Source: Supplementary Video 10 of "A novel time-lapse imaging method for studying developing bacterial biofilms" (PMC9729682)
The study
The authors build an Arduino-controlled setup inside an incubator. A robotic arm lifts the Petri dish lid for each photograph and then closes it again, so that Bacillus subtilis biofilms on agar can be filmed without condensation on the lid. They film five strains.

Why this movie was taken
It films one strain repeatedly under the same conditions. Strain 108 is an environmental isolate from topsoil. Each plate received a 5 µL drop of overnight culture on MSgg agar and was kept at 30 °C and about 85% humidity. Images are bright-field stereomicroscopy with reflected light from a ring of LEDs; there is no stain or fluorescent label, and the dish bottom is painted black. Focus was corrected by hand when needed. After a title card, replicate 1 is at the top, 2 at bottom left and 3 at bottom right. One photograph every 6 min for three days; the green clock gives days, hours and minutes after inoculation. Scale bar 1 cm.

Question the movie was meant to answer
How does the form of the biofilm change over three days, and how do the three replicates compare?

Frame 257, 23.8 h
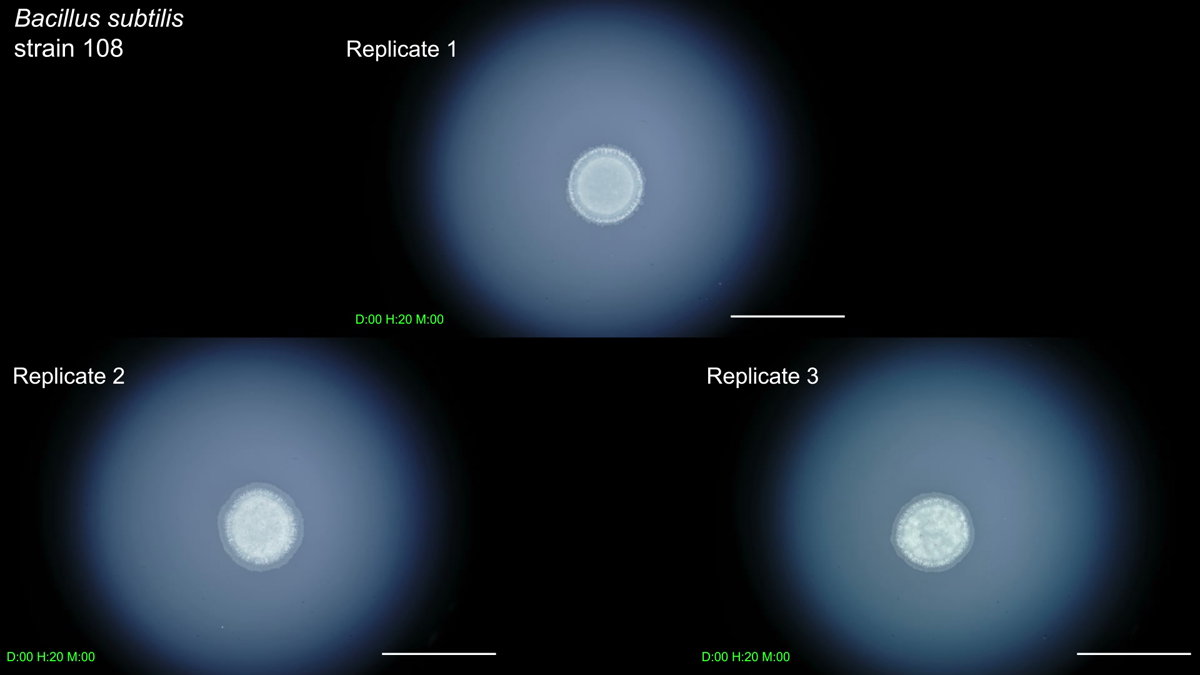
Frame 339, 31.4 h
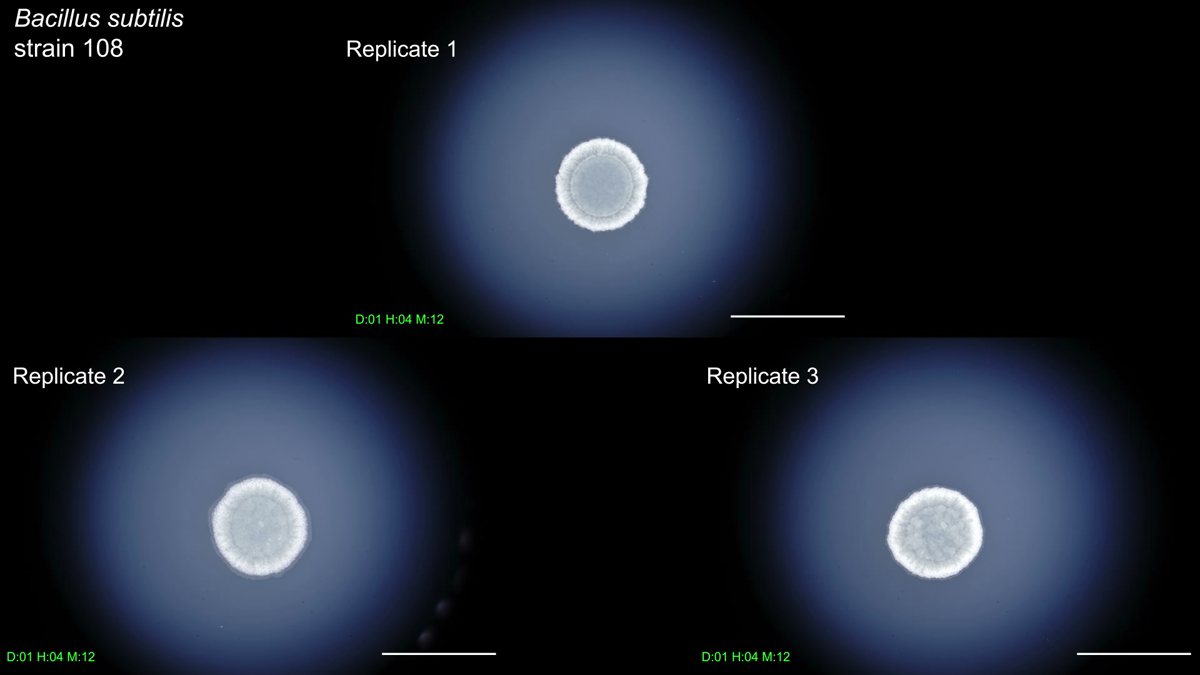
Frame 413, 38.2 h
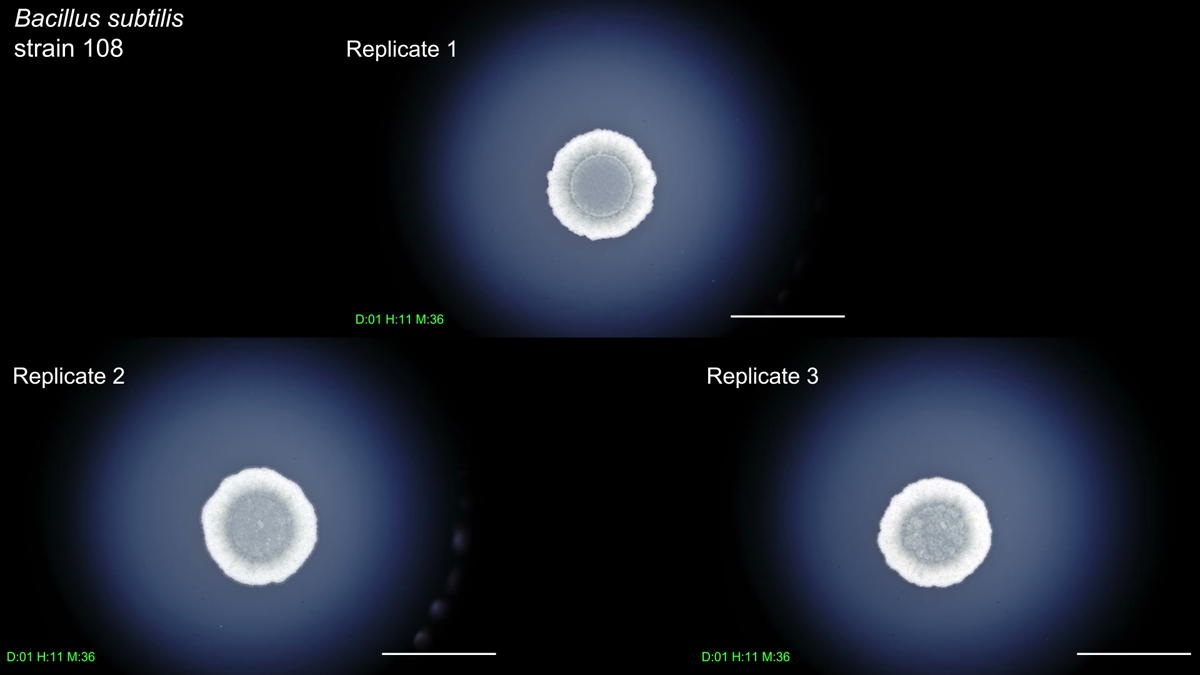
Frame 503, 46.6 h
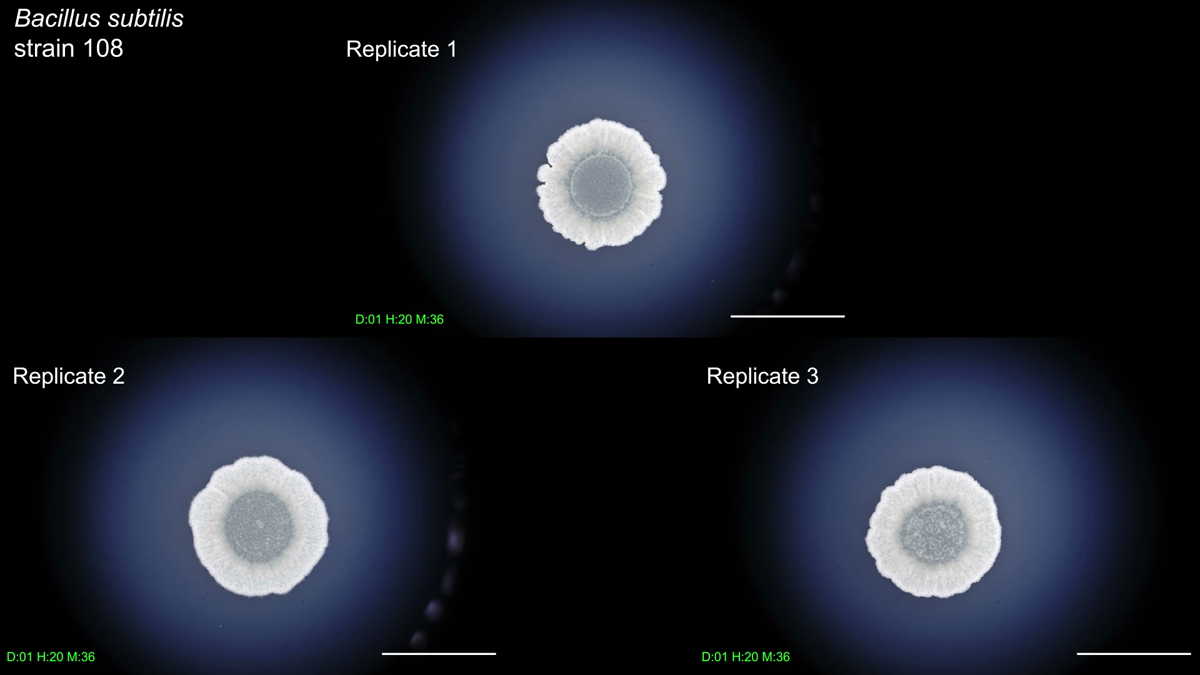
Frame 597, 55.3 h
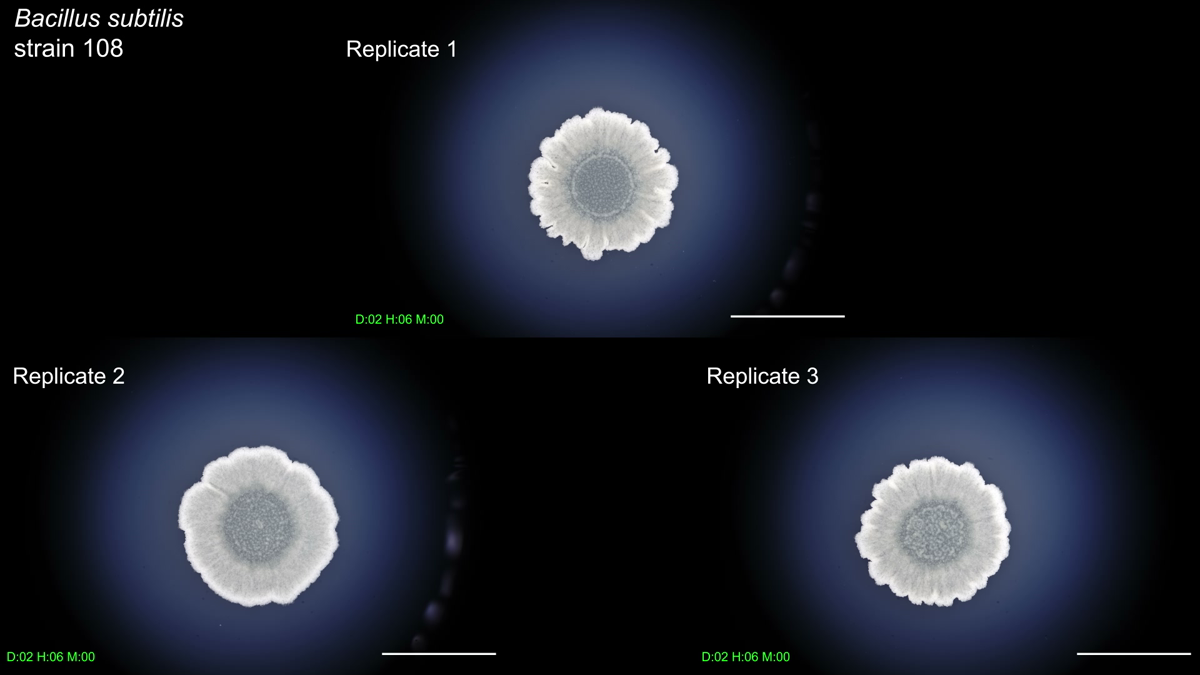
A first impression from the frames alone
A longer-lasting thin margin goes with a later lobed front. Replicate 1's dense spikes reach the outer edge first and it clefts first (about 39-42 h). Replicate 3 keeps only a trace of margin by 28 h and is finely scalloped by about 44 h. Replicate 2 keeps its margin to about 33-34 h and stays broadly lobed until about 56-60 h. Inference: a thin, possibly wet margin may smooth the front, so that lobing can amplify only after dense biofilm becomes the leading edge. A shared founding cause is an alternative. Against a simple effect on speed, edge advance rose to about 0.1 mm/h in all three colonies by 28-36 h, whatever their margin state.

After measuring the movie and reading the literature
Slow thin rim overtaken before colonies grow lobes
In all three soil Bacillus colonies filmed, a faint thin rim creeps outward until a faster dense front catches it, and the colony that keeps its rim longest is the last to grow deep lobes, but tests within single colonies did not show that the rim itself holds the edge smooth.

The observation is real; the cause proposed for it is not supported. Within single colonies, losing the rim early did not go with cleaving early in any of three colonies, and no intervention can be tested on these movies.

Seen: all three strain 108 colonies first spread as a faint thin film, visible as a translucent rim around brighter, denser biofilm. Measured at 360 angles, the rim narrows over hours as the dense front catches it. Its median width falls below 0.18 mm at 23.2 h on the movie's clock in replicate 1, 27.8 h in replicate 3 and 32.8 h in replicate 2, in that order for every cut-off tried. Deep lobing follows in the same order in 3 of 3: the perimeter ratio passes 1.10 at 41.6, 51.2 and 56.8 h. Chance alone gives this order once in six.

One part is corrected. Edge speed is not independent of the rim: in 3 of 3 colonies it steps up to about 0.10 mm/h within 0.8 h of rim loss. This is partly built in, since a merged edge must move with the dense front, and it was not detectable angle by angle. The plain reading is two fronts, the faster overtaking the slower.

Does the rim smooth the edge? Against: no local link to clefts, although the same test recovers cleft persistence; replicate 1's film is itself scalloped, and its fine roughness fell after rim loss; strain 106 stayed nearly round for about 40 h without a visible rim. For: fine roughness grew faster just after rim loss in replicates 2 and 3, and strain 102 kept a film and a broadly smooth front. The local test is weak because rim loss spans only 5-6 h around a colony.

Edge shape at 16 h, with a wide rim, already correlates with shape at 44 h (r=0.44-0.66, significant in 2 of 3). The memory fades: from 20 to 60 h it is lost in replicate 1, and fine detail survives in only 1 of 3. Replicate 1 began as a clean ring, the others as scattered microcolonies. I infer, untested, that founding or plate conditions set both overtaking time and starting roughness; founding does not separate replicates 2 and 3.

The paper calls the replicates highly comparable; its Fig 8 shows replicate 2's rim at one day without comment. A stall and recovery of the edge is known in NCIB 3610, as are thin leading chains that thicken. New here are only the overtaking times and their order with lobing. Many replicates, with founder number and agar wetness varied separately, would decide it.

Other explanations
1. Margin actively smooths the front (first reader), about 20%. For: order 3 of 3; fine roughness (modes 12-59) grew faster just after loss in 2 of 3 (R2 0.38 to 0.53 px and R3 0.38 to 0.47 in the 5 h after the break, against 0.41 to 0.38 and 0.32 to 0.38 in the 4 h before); strain 102 rounds off while it has a film. Against: in R1 fine roughness fell after loss (0.67 to 0.52 in 5 h) and grew only 0.007 per h at 24-32 h; local loss time does not predict local cleft onset (r=0.34, 0.28, -0.47; p=0.26, 0.40, 0.14) or depth at 45-65 h in any of 3 colonies (all p>0.05; the nearest, for 'earlier loss, deeper cleft', was p=0.053 for one cut-off in R2), while the control, depth at 55 h to 62 h, gives r=0.70, 0.90, 0.85, p<=0.006; R1's margin is itself scalloped; strain 106 stays round without a visible margin. The local test is weak: loss spans only about 5-6 h around a colony.
2. Chance agreement of rank in three colonies: about 30%, not excluded.
3. Nutrient-limited instability or pinning of the dense front. It could deepen the clefts in any account; it does not by itself order the replicates. Untested here.
4. Optical artefact (refocus, white balance). Under 5%: loss is gradual, and measured shifts do not coincide with R2's loss.

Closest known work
Nearest: PMC9759580 (Morris 2022, passages opened). NCIB 3610 on MSgg: the colony edge expands, stalls while the interior is fluid (needs poly-gamma-glutamate, not surfactin), then resumes. Same: edge speed dips and recovers. Differs: first hours, inward fluid front, 38 C in the passage read, no overtaken rim and no lobe timing.
PMC9486643 (passages opened): monolayer chains lead and later thicken into tissue; most wild-type features fall behind the edge, while several matrix mutants have more that catch up. Same: thin leading layer thickened from behind. Differs: microscopic field, no lobe timing.
PMC9122948 (passages opened): random placement of founders shapes later lineage structure; calls morphologies broadly similar across densities, which speaks against a strong founder effect on form.
PMC12934947 (passages opened): fluid outer edges and gelation set by matrix polymers. Differs: mutants, no lobe timing.
PMC10079924 (passages opened): simulated smooth-to-fingered transition through pinning. Differs: no thin film.
PMC6491038 (abstract only): thin-film theory of swarms and biofilms.
Left as new: in three replicate colonies, the measured times of overtaking, the matching step in edge speed, and the same order in lobing.

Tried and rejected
Refocus or camera shift as the cause of margin loss: rejected. Local margin loss predicting local cleft onset or depth: not found in 0 of 3 colonies, with a working positive control. Local margin loss predicting local speed-up: r=0.40 (p=0.07), 0.06 (p=0.57), 0.28 (p=0.53) in R1, R2, R3, so significant in 0 of 3; the speed link is shown only between colonies. 'Speed unrelated to margin': rejected. Limits: perimeter values before about 20-24 h are unreliable because the mask threshold falls inside the margin; width below about 2 px is near image blur; local cleft onset includes some angles already past threshold at the first time tested in R1 and R2 (28 h). First local-test script failed and was rerun. Speeds near 72 h are smoothing end effects. Two short segmentation glitches, R1 and R3 near 39-42 h, may inflate fine roughness there. Margin in Video 9 was judged by eye, not measured.

